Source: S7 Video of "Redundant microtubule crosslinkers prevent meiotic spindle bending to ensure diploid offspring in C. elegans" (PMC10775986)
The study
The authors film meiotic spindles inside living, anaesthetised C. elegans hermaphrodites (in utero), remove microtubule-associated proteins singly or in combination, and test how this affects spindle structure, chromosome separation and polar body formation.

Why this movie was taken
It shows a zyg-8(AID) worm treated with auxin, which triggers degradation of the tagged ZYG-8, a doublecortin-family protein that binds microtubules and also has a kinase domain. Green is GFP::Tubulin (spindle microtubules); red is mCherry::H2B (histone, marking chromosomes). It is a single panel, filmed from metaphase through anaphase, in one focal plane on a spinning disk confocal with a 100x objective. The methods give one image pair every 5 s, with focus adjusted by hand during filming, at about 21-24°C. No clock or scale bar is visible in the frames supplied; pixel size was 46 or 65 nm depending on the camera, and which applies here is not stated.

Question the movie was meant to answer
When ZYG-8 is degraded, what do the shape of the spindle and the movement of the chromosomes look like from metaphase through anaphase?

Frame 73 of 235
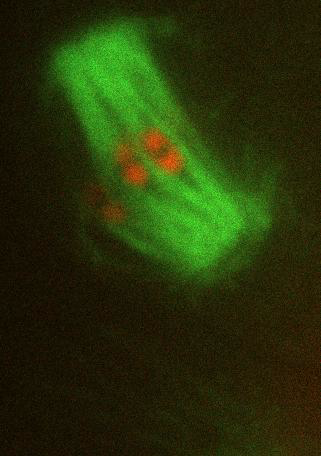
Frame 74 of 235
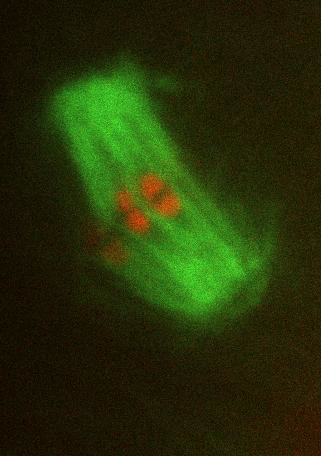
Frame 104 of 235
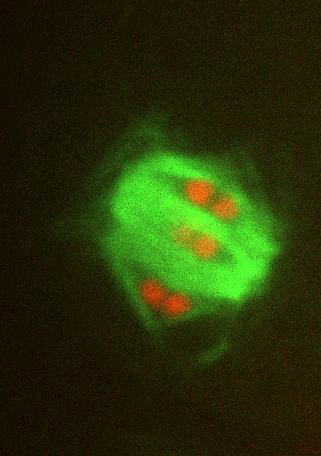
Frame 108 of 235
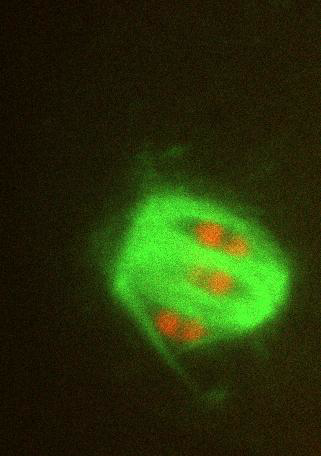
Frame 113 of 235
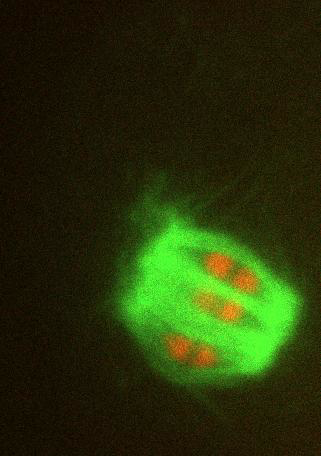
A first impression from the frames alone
Buckling may come from poles drawing together faster than bundles shorten, not from outward push alone. Seen: the long spindle folds near the equator, bundles kink and bow into the cytoplasm on both flanks, and the array then becomes short and wide. Inference: a spindle free to lengthen in cytoplasm need not buckle, whereas bundles of fixed length bow outward if their ends are pulled together. Buckling may therefore mark the onset of delayed pre-anaphase shortening in an array whose bundles are poorly crosslinked. This is an alternative to the excess outward force favoured in the notes; both could act in sequence.

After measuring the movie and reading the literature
Spindle kinks before it starts to shorten
In a worm egg depleted of ZYG-8, the overlong spindle is already kinked on one side while it is still lengthening, so the kink cannot have been started by the spindle's later shortening; whether that shortening then deepens the fold is unresolved.

The first reader proposed that the overlong spindle of a ZYG-8-depleted worm egg buckles because its poles are drawn together faster than its microtubule bundles shorten, so that buckling would mark the start of delayed shortening. The tests that would settle the cause, three-dimensional tracing and arrest or dynein loss, cannot be run on this movie. The test that can be run on timing came out against the idea.

The fold itself is real. The spindle stretches from about 174 to 257 pixels by frame 76, bends beside the chromosomes, and compacts to about 160 by frame 103. The bend is one-sided: left bundles kink outward, main right bundles curve inward, and only one thin strand bows out on the right.

Kinking starts too early for the reader's account. The left bundle that can be followed before the peak (1 of 1) is already bent about 33 degrees at frame 62. From there to frame 77 its contour rises from 224 to 271 pixels and its chord from 207 to 245. The reader had named growth of both lengths as the refutation. In zyg-8(or484) movie S8 the outline also folds, or breaks, while its extent still grows, and compacts later. So folding comes first in 2 of 2 folding spindles; four other movies start compact and cannot test it. The kink did not deepen between frames 62 and 68.

Could shortening deepen the fold afterwards? From frame 77 to 85 the contour-to-chord ratio rises in 2 of 3 traced bundles, but not on the right flank. Contour and chord slopes overlap within error in all three, and over frames 77-91 they fall at equal rates. This is suggestive only. Even a clear result could not distinguish poles folding the spindle from a folding spindle bringing its poles together.

The most likely account is that the midspindle gives way during over-elongation, and the spindle later shortens and recovers. The order is seen in these two spindles; the forces are inferred. Pulling from outside is not excluded.

The source paper reports rectangular and broken spindles that recover, citing this movie, but Figs 4-7 and 9, the text passages and the reviewer files examined do not give the order of kinking and shortening. The nearest paper opened, PMC11398696, already reports longer, bent spindles after ZYG-8 loss, bending in 5/5 unarrested movies, elongation and splaying in 10/10 APC-depleted oocytes, and excess outward force. What is left as new is small: the order of events in a spindle followed through to segregation.

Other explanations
1. Reader's account, buckling begins because poles draw together faster than bundles shorten: for onset about 10%. Against: its own refuting condition is met (f62-77 both lengths rise); S8 folds before compaction. For a later amplifying role: ratios rise in 2 of 3 bundles, but slopes overlap in 3 of 3, the right flank shows nothing, and rates are equal over f77-91.
2. Outward force alone throughout: about 10%. For: published elongation and outward force. Against: chord falls at 4.9 px/frame after f77 while left sag rises (49 to 63 and 64 to 79 px).
3. External bending by cortex or cytoplasm: about 20%. For: one-sided convex-concave bend; the paper suggests dynein pulling for its anaphase B bending. Against: different stage; the cortex is not visible near the spindle at f60-90. Not testable here.
4. Loss of bundle crosslinking as the weak point: compatible with the best account. For: loose strands and a lower-left bundle with a free end at f62-75. No crosslinker is imaged; the paper finds SPD-1 increased, and KLP-19 unchanged, after zyg-8(RNAi), measured at anaphase for SPD-1, which does not favour simple loss of these crosslinkers.
5. Projection or focus: about 10% as main cause, more as a bias on lengths. Against: in-focus kinked bundles and both poles over many frames.

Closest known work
PMC11398696 (opened by keyword passages; its figures and videos not seen) is nearest. Same: longer and more bent zyg-8(or484) and ZYG-8 AID spindles, midspindle bending in 5/5 unarrested acute-AID movies, elongation and splaying in 10/10 emb-30(RNAi) oocytes; authors suggest that stable microtubules plus excess outward force bend the midspindle. Differs, and left as new: the order, kink during lengthening and then compaction, in a spindle followed through to segregation; their unarrested movies did not reach segregation. The passages do not say whether arrested spindles fold equally.
PMC10775986 (source, opened): broken or rectangular spindles that recover; no ordering.
PMC8963883 (opened, passages): acute dynein loss splays poles; background only.
PMC10690225, PMC5614648, PMC9235856: search results only.

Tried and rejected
Structure-tensor bend angle after about f82 (low coherence). Contour via midspindle centroid (cuts the corner). My earlier claim that chord falls before contour: weakened, because the image-guided retrace gives overlapping slopes in 3 of 3 bundles. Refocus as sole cause of the fold: rejected, kinks precede f73-74. Equal bowing on both flanks: rejected. Control comparison: S1 starts compact. Bundle tracing in S8: not attempted. Blind second observer, 3D, APC arrest and dynein loss: not possible here.

